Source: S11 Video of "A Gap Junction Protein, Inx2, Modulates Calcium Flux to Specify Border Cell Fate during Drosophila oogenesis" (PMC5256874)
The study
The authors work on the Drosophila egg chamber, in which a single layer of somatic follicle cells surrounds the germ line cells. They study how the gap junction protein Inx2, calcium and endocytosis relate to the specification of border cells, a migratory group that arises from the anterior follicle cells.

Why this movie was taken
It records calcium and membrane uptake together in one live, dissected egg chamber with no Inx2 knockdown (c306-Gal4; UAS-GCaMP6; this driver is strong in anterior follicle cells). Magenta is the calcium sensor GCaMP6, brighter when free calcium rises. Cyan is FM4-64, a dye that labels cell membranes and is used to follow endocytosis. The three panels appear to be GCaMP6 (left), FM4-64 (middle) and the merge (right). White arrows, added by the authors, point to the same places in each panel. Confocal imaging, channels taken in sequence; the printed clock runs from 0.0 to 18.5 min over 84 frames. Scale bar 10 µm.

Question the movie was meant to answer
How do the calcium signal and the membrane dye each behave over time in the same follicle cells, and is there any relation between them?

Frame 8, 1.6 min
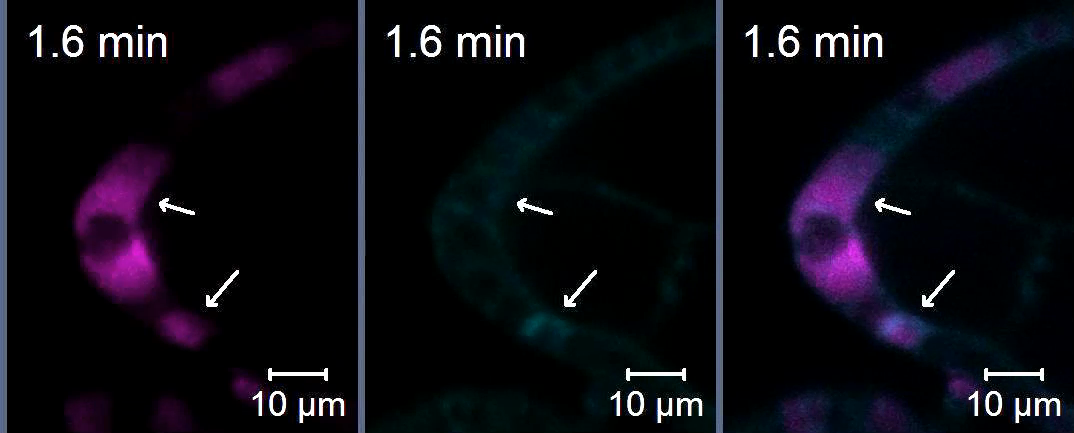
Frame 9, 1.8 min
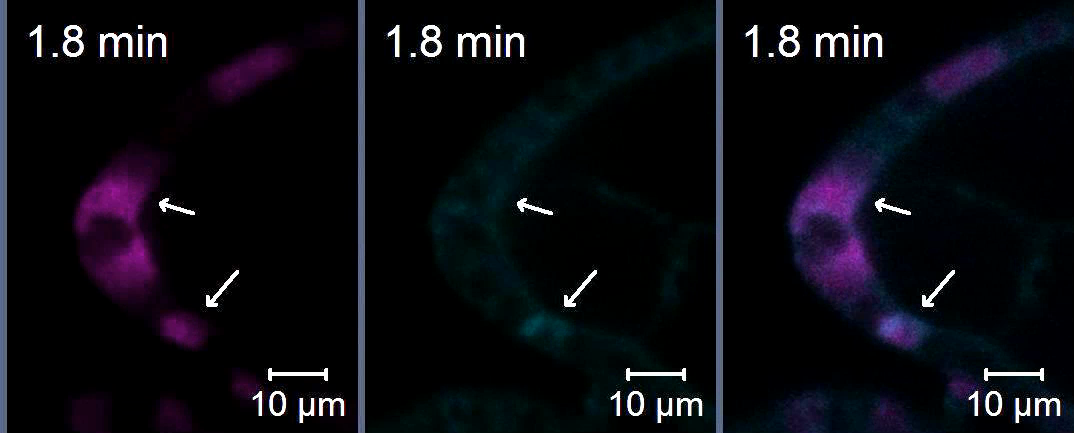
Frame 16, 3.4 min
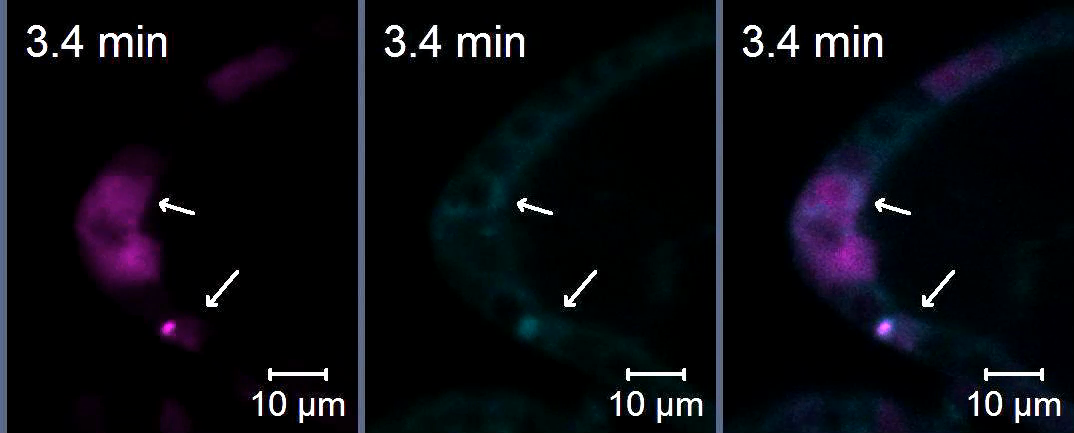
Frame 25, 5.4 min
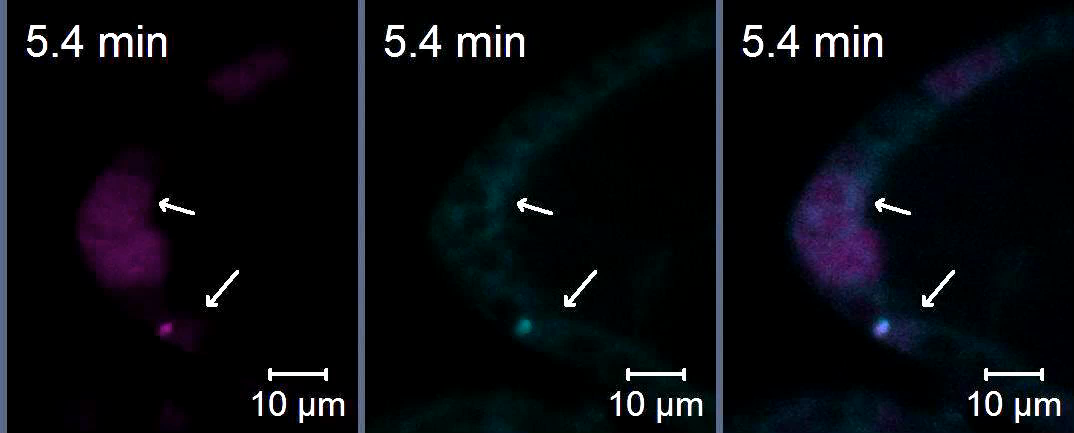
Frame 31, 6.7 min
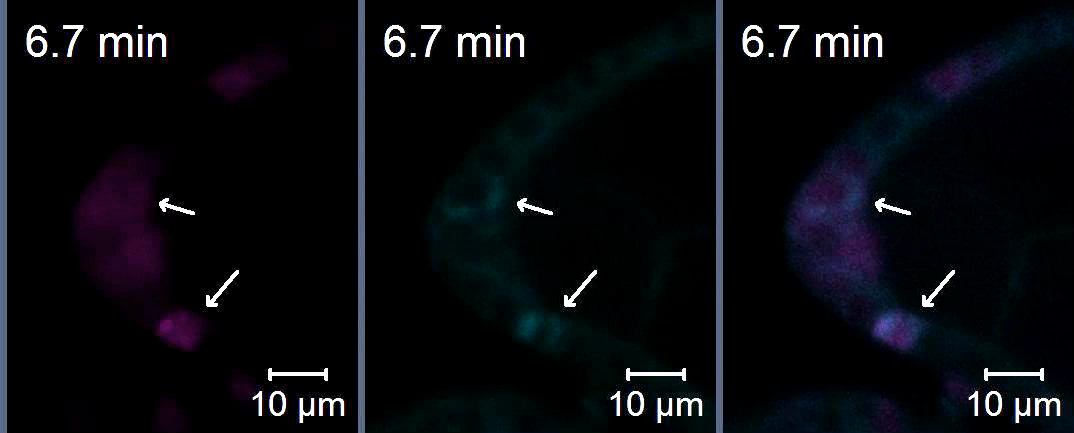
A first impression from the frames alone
In one compact compartment the calcium sensor fades while the membrane dye brightens. From 3.4 to 5.4 min GCaMP6 in the focus falls by about half, while FM4-64 in the same spot becomes sharper and brighter. Neither bleed-through of dye into the sensor channel nor a simple focus change readily gives opposite trends, although bleaching of the sensor alone could contribute. Local calcium could be falling while endocytic membrane compacts. Another possibility is that sensor protein was enclosed in an autophagic or endolysosomal compartment that then acidified: GCaMP sensors are known to dim at low pH, and FM4-64 stays in membranes. In that case the focus would report turnover or maturation rather than calcium. Both mechanisms are guesses.

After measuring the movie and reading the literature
Spot's opposite colour trends probably reflect focus drift
In one spot in one fly egg chamber the calcium sensor dims while the membrane dye sharpens, but the sensor was dimming in most of the tissue, the same pairing occurs elsewhere about as often as chance would give, and the imaged plane probably shifted, so the spot is weak evidence for a maturing compartment.

What is seen. In one spot in one cell, about 2 µm wide, GCaMP falls between 3.4 and 5.4 min (peak 252, clipped, to 138) while FM4-64 sharpens and its peak rises from 83.5 to 120.6 (8, 37). The first reader's observation is confirmed. The proposed cause, a compartment losing calcium or acidifying while its membrane compacts, is not supported.

What could not be tested. There is one optical plane and no calcium-insensitive marker, so depth and true calcium are inferred. No other opened movie carries both channels (0 of 5).

Specificity. GCaMP falls in 4 of 4 comparison regions between the unsaturated frames 19 and 25: 0.58 remains in the spot, 0.69-0.77 elsewhere (37). Over frames 16-25, of 71 two-micron tiles outside this cell, 58 lose GCaMP, 24 gain FM4-64 and 20 do both; chance pairing predicts 19.6 (38). The pairing therefore needs no coupling between calcium and membrane. The spot is still the strongest FM rise in the tissue (25, 38), and its GCaMP loss is the largest of the five regions, so it is not wholly ordinary.

Redistribution and reversal. Dye summed over the cell does not rise in the window (8), nor does a fixed disc, although the disc had gained dye before frame 16 and lost it later (17). By 6.7-7.8 min the spot reopens into a broad cell profile and lower-cell GCaMP returns from 44 to about 90 (8). A maturing endolysosome would not be expected to do that, and an acidifying one would hardly stay four times brighter than its cytosol (37), though GCaMP6s is pH sensitive (34).

Plane movement. A distant nurse-cell membrane is undetectable at frames 22-25, when dye in the spot peaks, and partly returns (11). Later FM images match earlier ones in reverse order (17). Against this, about 91% of that membrane's loss precedes frame 16 (11), image change over frames 16-25 is not unusual (38), smooth-curve nulls are not clearly beaten, and the second excursion is weaker (25, 37). I put a shifting section or deforming tissue, plus shared GCaMP decline, at about 65%. Extra local calcium relaxation is the main rival.

Print. S6D shows this spot up to 3.6 min as an example of calcium preceding dye internalization (7, 9); the nurse-cell membrane fades in those panels. S4 shows the separate vesicle assay (39). Axial motion creating apparent relations in GCaMP data is known (35). What is left is a caution about this one example, not about the paper's other evidence. A z-stack with a cytosolic marker would settle it.

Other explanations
1. Local calcium relaxing after a real subcellular rise (about 20%, alone or on top of movement). For: the GCaMP focus appears at 2.0-2.9 min (8), after neighbours flashed; it fades more than 4 of 4 comparison regions (0.58 against 0.69-0.77; 37). Against: excess is modest and its appearance coincides with the nurse-cell membrane leaving the plane (11). Untested: needs a calcium-insensitive marker.
2. Cell shape change or squeezing (about 10%). Would be compact and reversible. Against: the distant nurse-cell junction changes as well (11). Not separable from focus change in one plane.
3. Acidifying autophagic/endolysosomal compartment (about 3%). For: GCaMP6s is pH-sensitive (pKa 6.16 Ca-bound, 9.6 Ca-free; 34), and the focus has some excess loss. Against: focus stays about 4 times brighter than its cytosol at f25 (37); it reopens into a cell profile (8); most of the fall is shared (37, 38). Direct test (bafilomycin, Rab7/Lamp1) not available.
4. Bleaching alone (about 2%). Cannot compact the dye, and lower-cell GCaMP recovers 44 to about 90 (8).
5. Bleed-through as main cause: disfavoured, because trends are opposite and FM peak later rises by about a third with flat GCaMP (25). Saturation affects frames 14-18 only (17); the fall continues in unsaturated frames.

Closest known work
Nearest for the biology: PMC5256874 (opened: 7, 9, 10, 16, 39), same movie, read as calcium followed by dye internalization; does not report the opposite trend, the reopening or the plane change.
Nearest for the explanation: PMC7318612 (opened in part, 35), axial motion alters GCaMP signals from small structures; correction changed apparent dependence on locomotion in 27% of 1321 synapses. Same kind of confound; mouse cortex, with a reference volume, so depth was measured there and is only inferred here.
PMC5039633 (opened in part, 34): GCaMP6s pH dependence in vitro.
PMC8330916 (opened in part, 31): same group's later calcium work in anterior follicle cells; no FM4-64 pairing in passages returned.
PMC2225589 (abstract only, 36): FM4-64 with fura-2 in neurons, bleed-through concern.
Left as new: only a caution about this one example.

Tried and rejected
First peak search caught the arrow tip (4); redone with it masked (8). First rest-of-image correlation collapsed at frame 46 because the clock text widened (11); redone with text masked (17, 25, 38). Lateral drift estimate (11) was dominated by fixed text and is not used. Circular-shift null does not separate the smooth curves (25). Lag-9 image change over frames 16-25 is unremarkable (38). Merge panel is clipped as well (17). Tile test for the second excursion had only 2 bright enough tiles, so it is uninformative (38).

